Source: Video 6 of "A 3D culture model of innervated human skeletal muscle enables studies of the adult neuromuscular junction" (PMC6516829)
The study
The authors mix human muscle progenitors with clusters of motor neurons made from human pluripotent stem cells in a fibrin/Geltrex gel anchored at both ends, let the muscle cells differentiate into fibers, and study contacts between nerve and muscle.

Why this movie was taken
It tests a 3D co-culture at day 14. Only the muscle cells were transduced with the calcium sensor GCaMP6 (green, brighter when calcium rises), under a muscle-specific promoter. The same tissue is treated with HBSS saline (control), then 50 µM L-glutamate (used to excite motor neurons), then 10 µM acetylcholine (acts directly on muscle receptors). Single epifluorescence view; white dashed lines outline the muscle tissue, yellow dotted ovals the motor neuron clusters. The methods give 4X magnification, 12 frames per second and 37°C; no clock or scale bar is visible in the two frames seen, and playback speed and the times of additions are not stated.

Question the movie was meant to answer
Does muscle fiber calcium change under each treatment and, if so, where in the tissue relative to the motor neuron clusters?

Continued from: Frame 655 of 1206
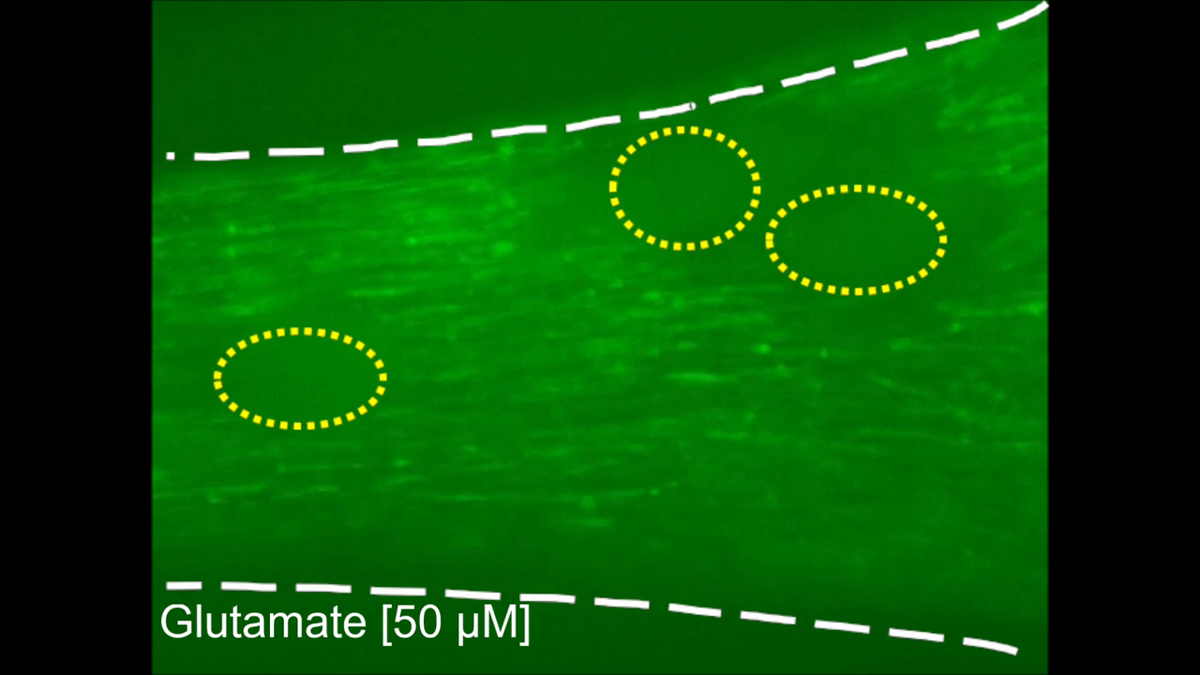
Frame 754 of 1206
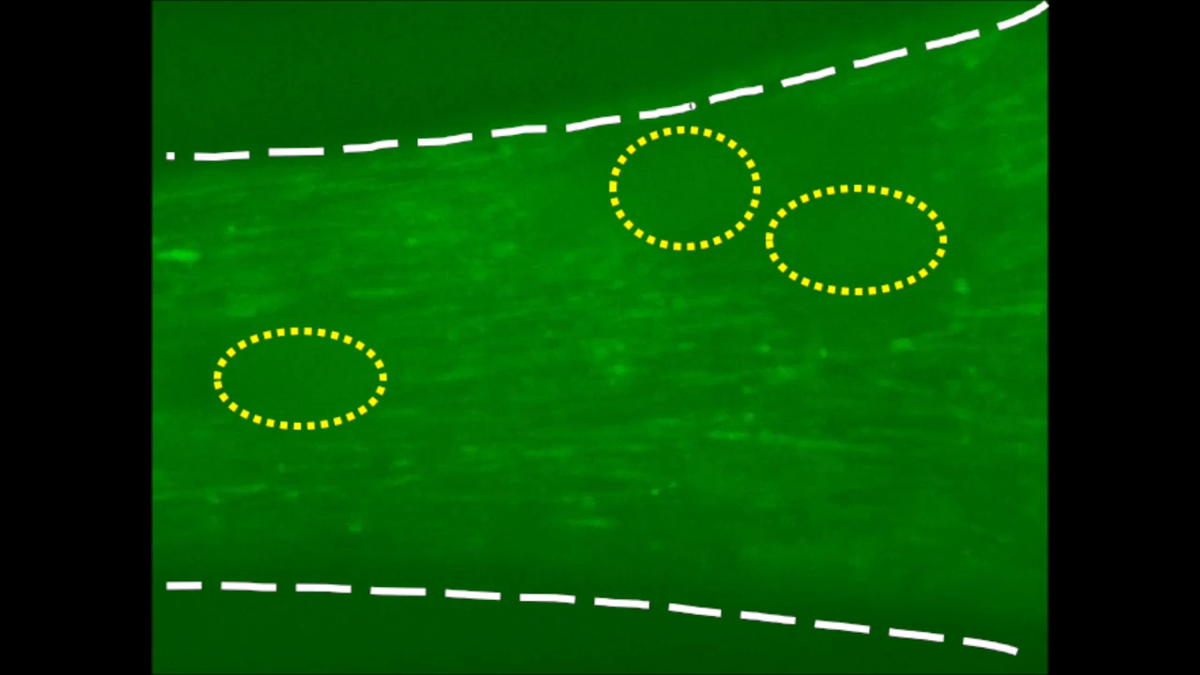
The muscle as a whole is losing calcium signal over these roughly 8 s at the acquisition rate, but many fibers keep firing in rhythm. Pulses come about every 1.5 to 2 s, slightly faster than before, and many trains are still running at frame 754. They are clearest in mid-tissue, on the opposite-edge side of the narrower-end cluster, and beyond the paired clusters at the wider end. The band between the narrower-end cluster and the nearby edge fades most, so the first strong responders are among the first to lose their drive.

This unequal decline suggests that some motor neurons or synapses tire, or some receptors desensitize, while other fibers still receive enough drive to recharge and fire. Sustained weak depolarization making muscle fire by its own rhythm is also possible. Bleaching would not explain pulses that return to similar heights.

The glutamate label is gone by frame 706, after the decline began, and its loss does not prove washout; the continuing trains suggest the stimulus is still present. The short segment at the narrower end, silent since about frame 550, fires near 724 and again near 751. The response has shrunk, but it has not ended.

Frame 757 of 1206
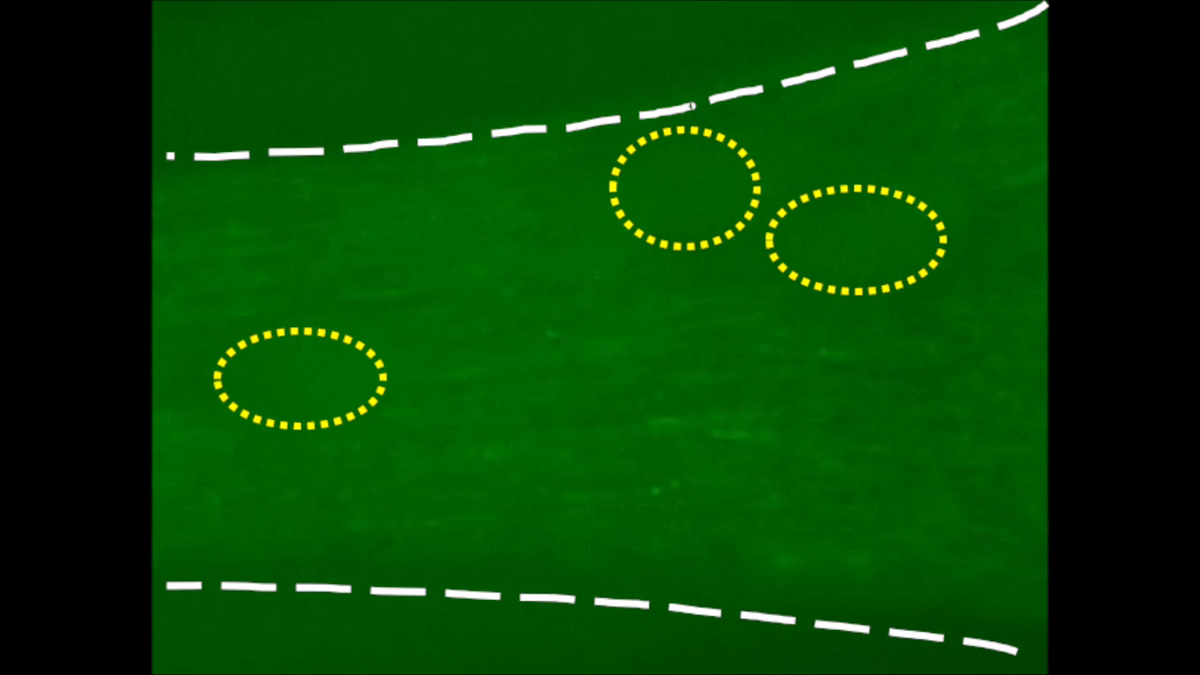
The muscle fibers are now back near resting calcium, but they almost certainly did not get there within these three frames. Fibers all along the tissue lose GCaMP6 signal at once, in about 0.25 s at the acquisition rate, although many were still firing in rhythm just before and each pulse took about a second to decay. The area outside the tissue and the motor neuron clusters darken too, so this is most likely a cut to a later recording, probably the one before acetylcholine. When the rhythmic firing stopped is therefore hidden.

The small mid-tissue spots and a short segment near them stay in place, which identifies the same tissue. Fibers and round spots beyond the paired clusters have nearly vanished, as has the bright segment at the narrower end, so their earlier brightness was probably raised calcium rather than extra sensor. Recovery from glutamate therefore appears largely complete, although changed illumination or focus could exaggerate it. With no treatment label, this serves as the new baseline for acetylcholine.

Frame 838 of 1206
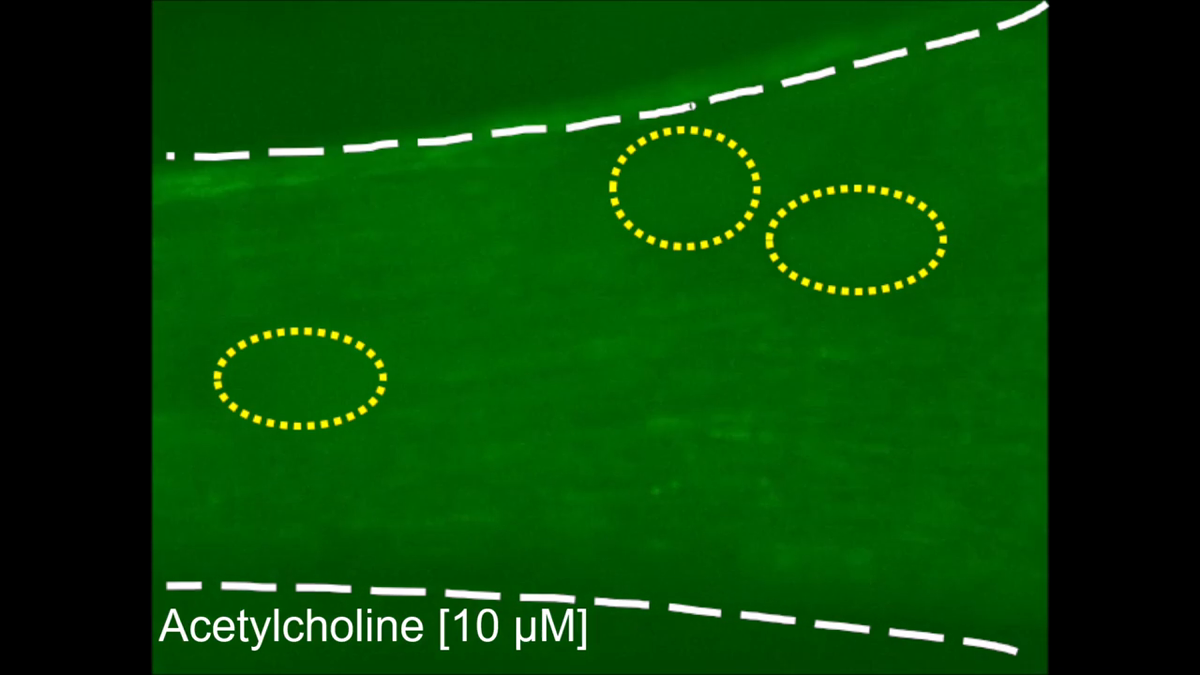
Muscle fibers along the edge nearest the paired clusters are the first to raise calcium as the acetylcholine label appears, within about 0.25 s at the acquisition rate. GCaMP6 is still low there at frame 835 but forms a streaked band by frame 838, while the deeper fibers and the cluster borders stay near rest. Acetylcholine probably reaches these outer fibers first from the bath and opens their nicotinic receptors directly, so the pattern follows agonist arrival rather than the clusters. The band crosses slightly outside the drawn outline, so muscle probably extends past it; steady mid-tissue landmarks argue against whole-tissue movement. Fluid disturbance is not excluded this early.

Before the label, several long fibers between the narrower-end cluster and this same edge, and one fiber at the wider end, fire together. All are at rest at frame 784 and bright by 787, peak at 790 and decay over about 2 s. This resembles the joint firing before glutamate and involves the fibers that answered glutamate first. It is probably spontaneous, from muscle or from a shared nerve input, and shows that these fibers remain excitable after glutamate.

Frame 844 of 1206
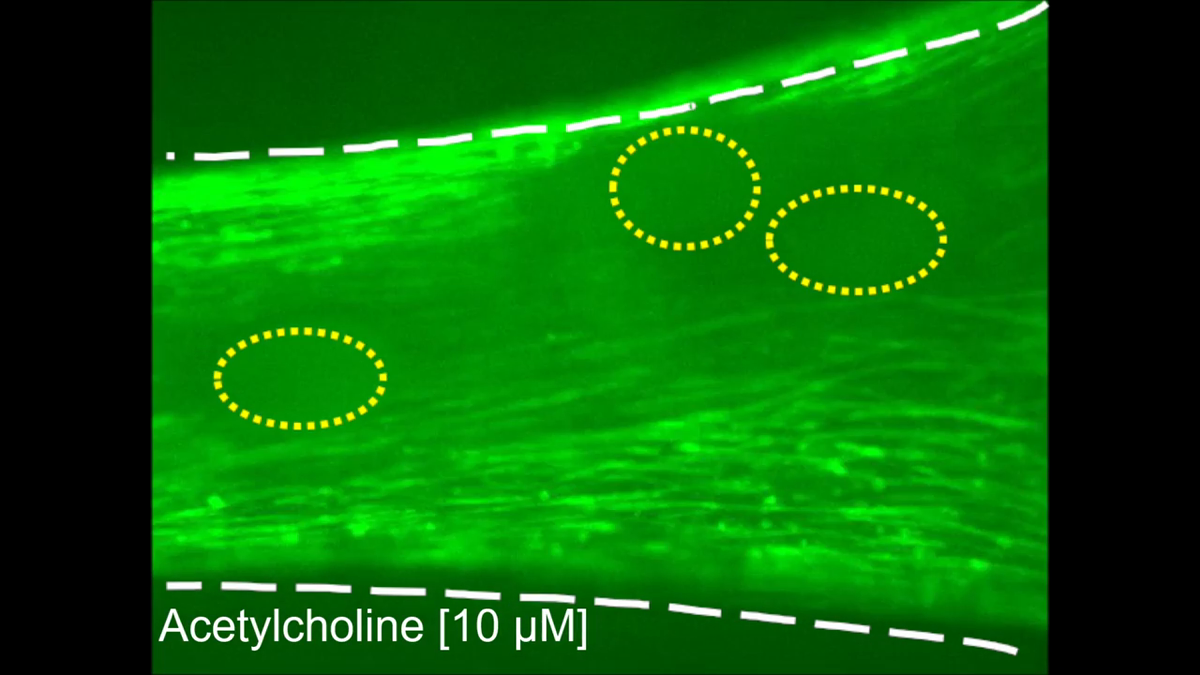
Acetylcholine now makes muscle fibers release calcium almost together along both sides of the tissue, within about 0.5 s at the acquisition rate. The edge band that led at frame 838 strengthens, and by frame 840 long fibers across the opposite half have joined; both regions are much brighter by frame 843. Bath flow probably carries acetylcholine to both sides, since diffusion across the tissue would be too slow. There it opens nicotinic receptors, and the depolarization triggers calcium release. Fluid disturbance alone is now unlikely, because saline recruited far fewer fibers.

The opposite-edge fibers, weak in glutamate, clearly carry sensor and can respond. This makes missing sensor or unresponsive muscle a poor explanation for their earlier silence and supports limited innervation, although a focus difference between recordings remains possible.

Around the three clusters, GCaMP6 rises only diffusely. Muscle there may be sparse, out of focus or reached later by agonist, so distance from the clusters does not by itself explain this pattern.

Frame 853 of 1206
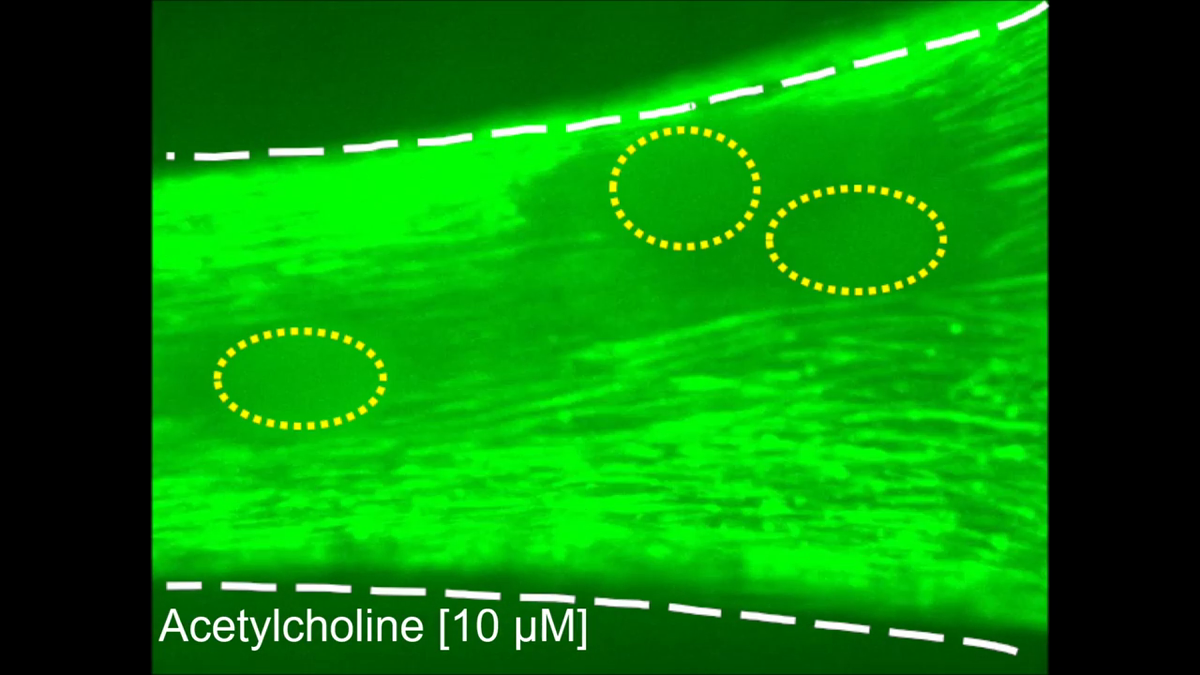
Acetylcholine is now driving most of the visible muscle into a strong calcium rise, recruiting deeper fibers about 0.75 s after the edges at the acquisition rate. GCaMP6 climbs through frame 849 and more gently to frame 853. Fibers between mid-tissue and the paired clusters brighten, as do short streaks beyond those clusters at the wider end. This inward order probably follows agonist penetration from the bath, with open nicotinic receptors keeping the fibers depolarized and calcium release outpacing reuptake. The edge bands reach the display maximum, so slower brightening may partly be saturation.

The tissue immediately around the paired clusters stays dim while fibers on all sides respond, which strengthens the idea that little muscle lies there in focus. Neuron-driven release could contribute, since neurons also carry nicotinic receptors, but the response does not spread from the clusters. The bright spots barely move, so contraction, if present, is probably near-isometric between the anchors.

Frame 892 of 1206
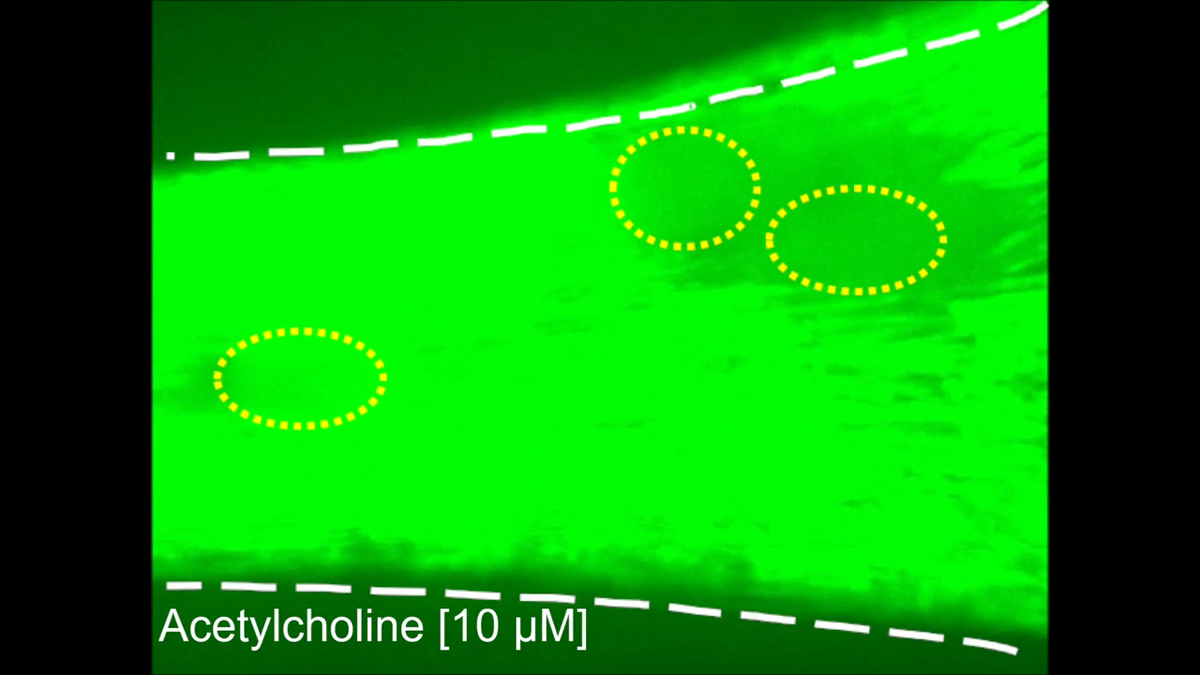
Acetylcholine has now recruited nearly all the visible muscle, and calcium keeps rising for about 3 s at the acquisition rate with no sign of recovery. The responding bands on both sides widen inward through frame 866, individual fibers in the strip between them brighten by frame 873, and only scattered dark streaks remain by frame 892. Acetylcholine is probably still penetrating inward, while open nicotinic receptors keep fibers depolarized and calcium release outpaces reuptake; any receptor desensitization is not yet visible. The rise is smooth, without the separate pulses fibers gave under glutamate, as expected when agonist is held on the receptors, though saturation would hide pulses in the brightest fibers.

Display saturation now hides differences in size between fibers, and glow from neighbors may fill some gaps. The zone bordering the narrower-end cluster brightens strongly, but the cluster itself, which carries no sensor, brightens almost as much. Much of that signal is therefore probably light from surrounding fibers, and it does not show that muscle touches the cluster. Around the paired clusters the signal rises only diffusely, which still suggests sparse or out-of-focus muscle. None of this reports neuronal firing.

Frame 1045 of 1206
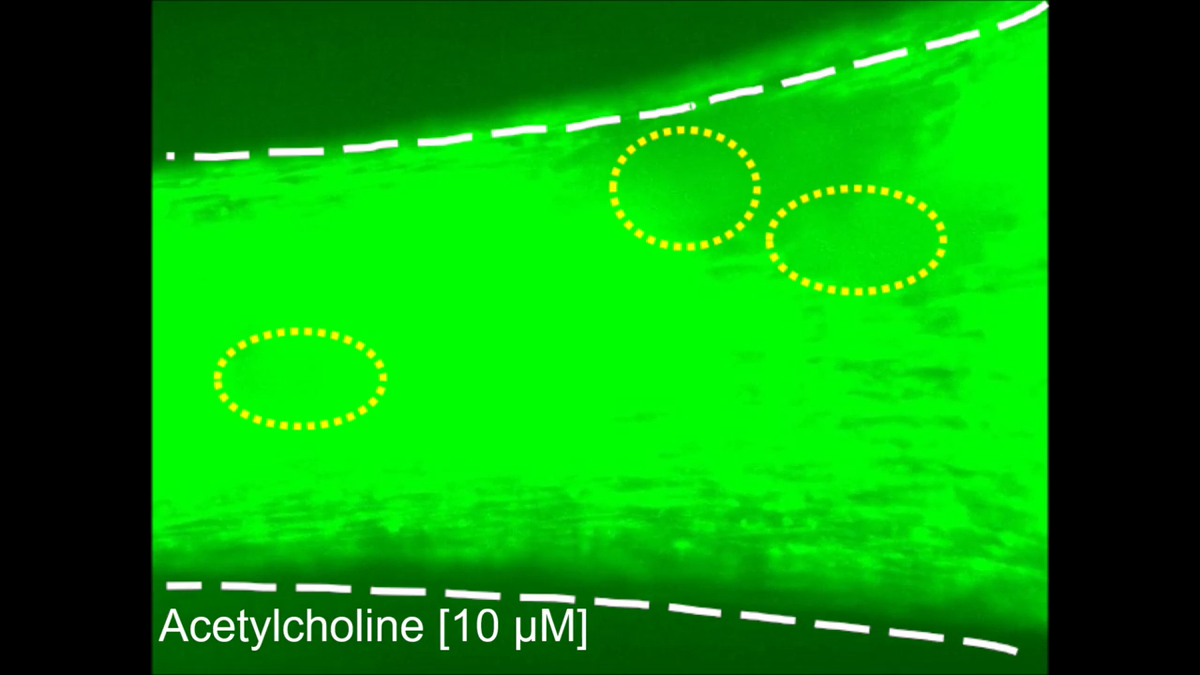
Acetylcholine holds muscle calcium at its peak in the deep tissue for several seconds, while recovery begins early along the opposite edge. The outermost fibers there stop rising at about frame 892 and are already dimming by about 904, some 5 s after they first responded at the acquisition rate, while fibers around and beyond the paired clusters are still filling in until about frame 950. The edge nearest the paired clusters follows, dimming from about frame 960. By frame 1045 fibers along both edges are separately visible again, and the deep band stays at the display maximum.

The edge fibers were recruited first, so their nicotinic receptors have probably desensitized longest, letting sarcoplasmic reticulum pumps outpace release. In cells expressing human muscle receptors, 1 mM acetylcholine desensitizes the current within a few hundred milliseconds [PMC6767687]; the lower dose here should act more slowly. Acetylcholinesterase breaking down the agonist could contribute. Saturation and overlapping light from thicker muscle may hide a similar decline in the middle.

The order is not strictly first in, first out: streaks below the paired clusters filled late yet darken again early. They are probably gaps or fibers with little sensor, filled by neighbors' glow. The signal over the clusters rises and falls with the surrounding muscle, supporting spillover rather than neuronal calcium.

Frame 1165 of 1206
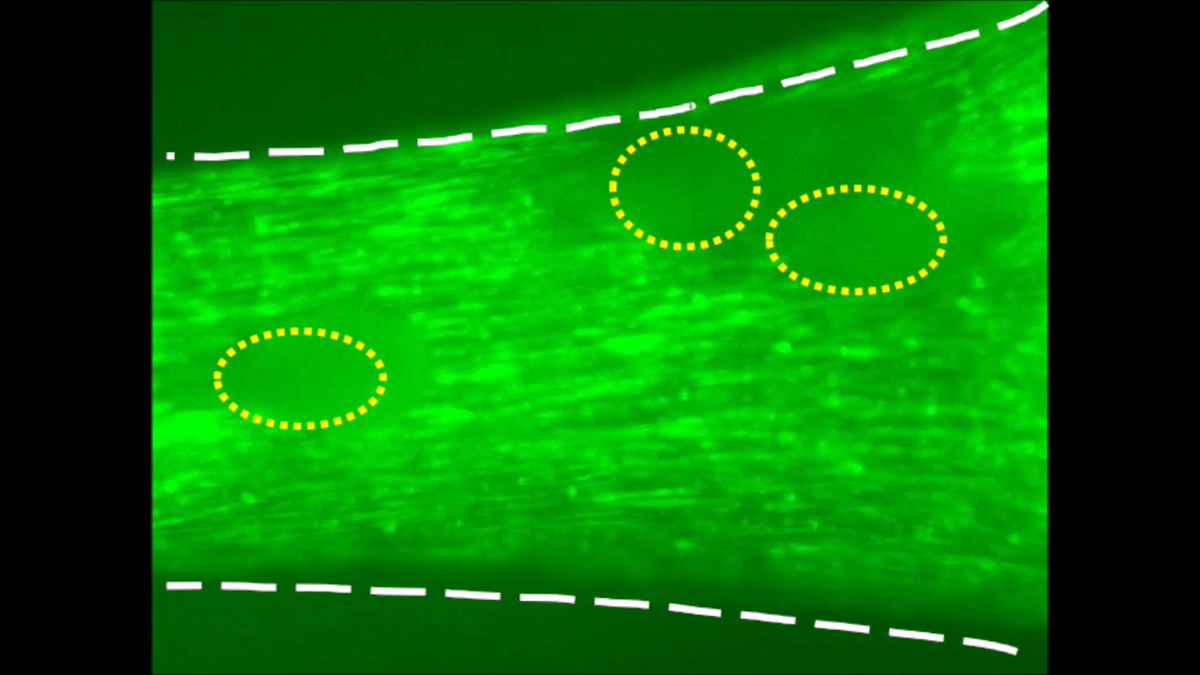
The muscle fibers are now clearing calcium throughout the tissue, including the deep band, over about 10 s at the acquisition rate. Deep fibers at the wider end drop below the display maximum first, by about frame 1085. Those between the clusters follow by frame 1125, and some beside the narrower-end cluster are still bright at frame 1165. Saturation hid when each decline began, so this order may partly reflect peak size or muscle thickness.

Nicotinic receptors have probably desensitized, letting the sarcoplasmic reticulum pumps take calcium back up. Acetylcholinesterase could help. The label disappears by frame 1048, after the edges began recovering, and does not prove washout. GCaMP6 remains well above baseline, so recovery is incomplete. The fall is smooth, without the rhythmic pulses seen under glutamate.

As the glow fades, a smooth dim zone reappears around the narrower-end cluster as well as the paired ones, so little muscle probably lies in focus against any of the clusters. Small round spots at the wider end stay bright, perhaps unfused or damaged cells clearing calcium poorly.

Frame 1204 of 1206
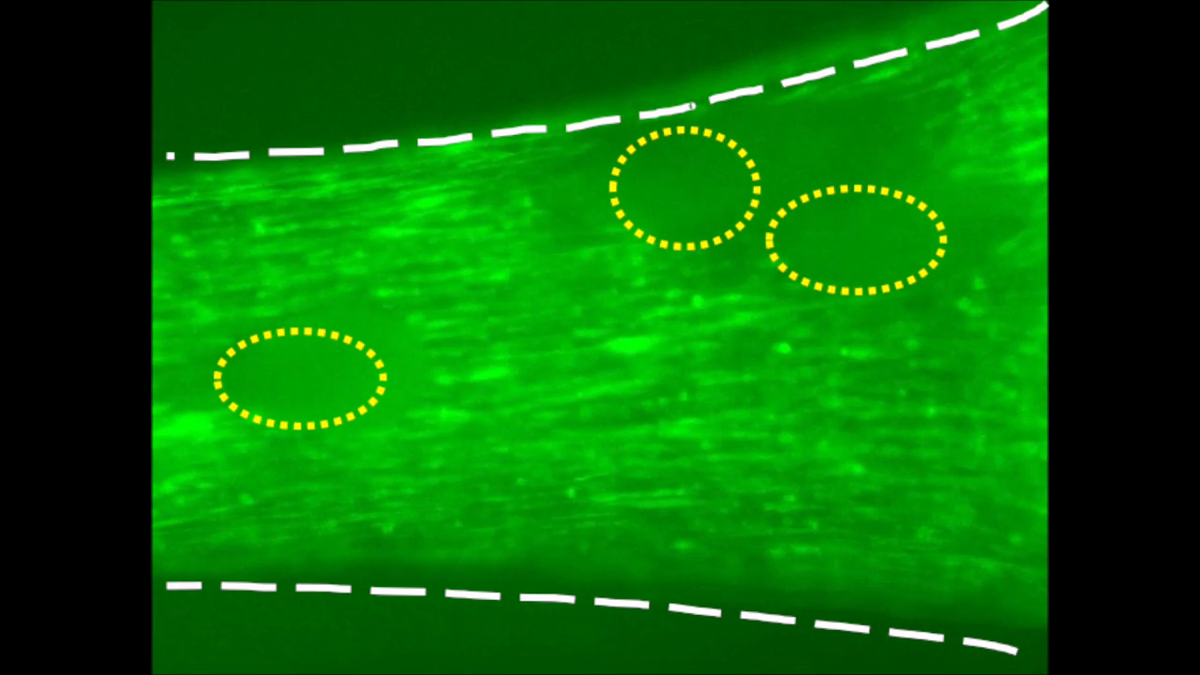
The muscle fibers keep lowering their calcium slowly and together, over about 3 s at the acquisition rate, with no new transients. GCaMP6 falls smoothly in the deep band and beside the narrower-end cluster, where few fibers remain at the display maximum, but most fibers are still well above baseline when the movie ends. Receptor desensitization probably continues to let the pumps gain on calcium release, while remaining acetylcholine could keep some release going. The brightest mid-tissue segment and the small round spots also dim slightly but stay brighter than their surroundings, so extra sensor is as plausible as the poor calcium clearance suggested earlier for the spots.

Across the movie, saline evokes weak, patchy pulses, glutamate a regional response of independent rhythmic trains in the cluster-bearing part of the tissue, and acetylcholine a smooth, nearly tissue-wide rise. This fits functional innervation of a subset of fibers. This movie alone cannot prove synaptic transmission, but other movies of the study support it: glutamate leaves a muscle-only tissue almost silent, and botulinum toxin or d-tubocurarine abolishes most of its effect in another co-culture.

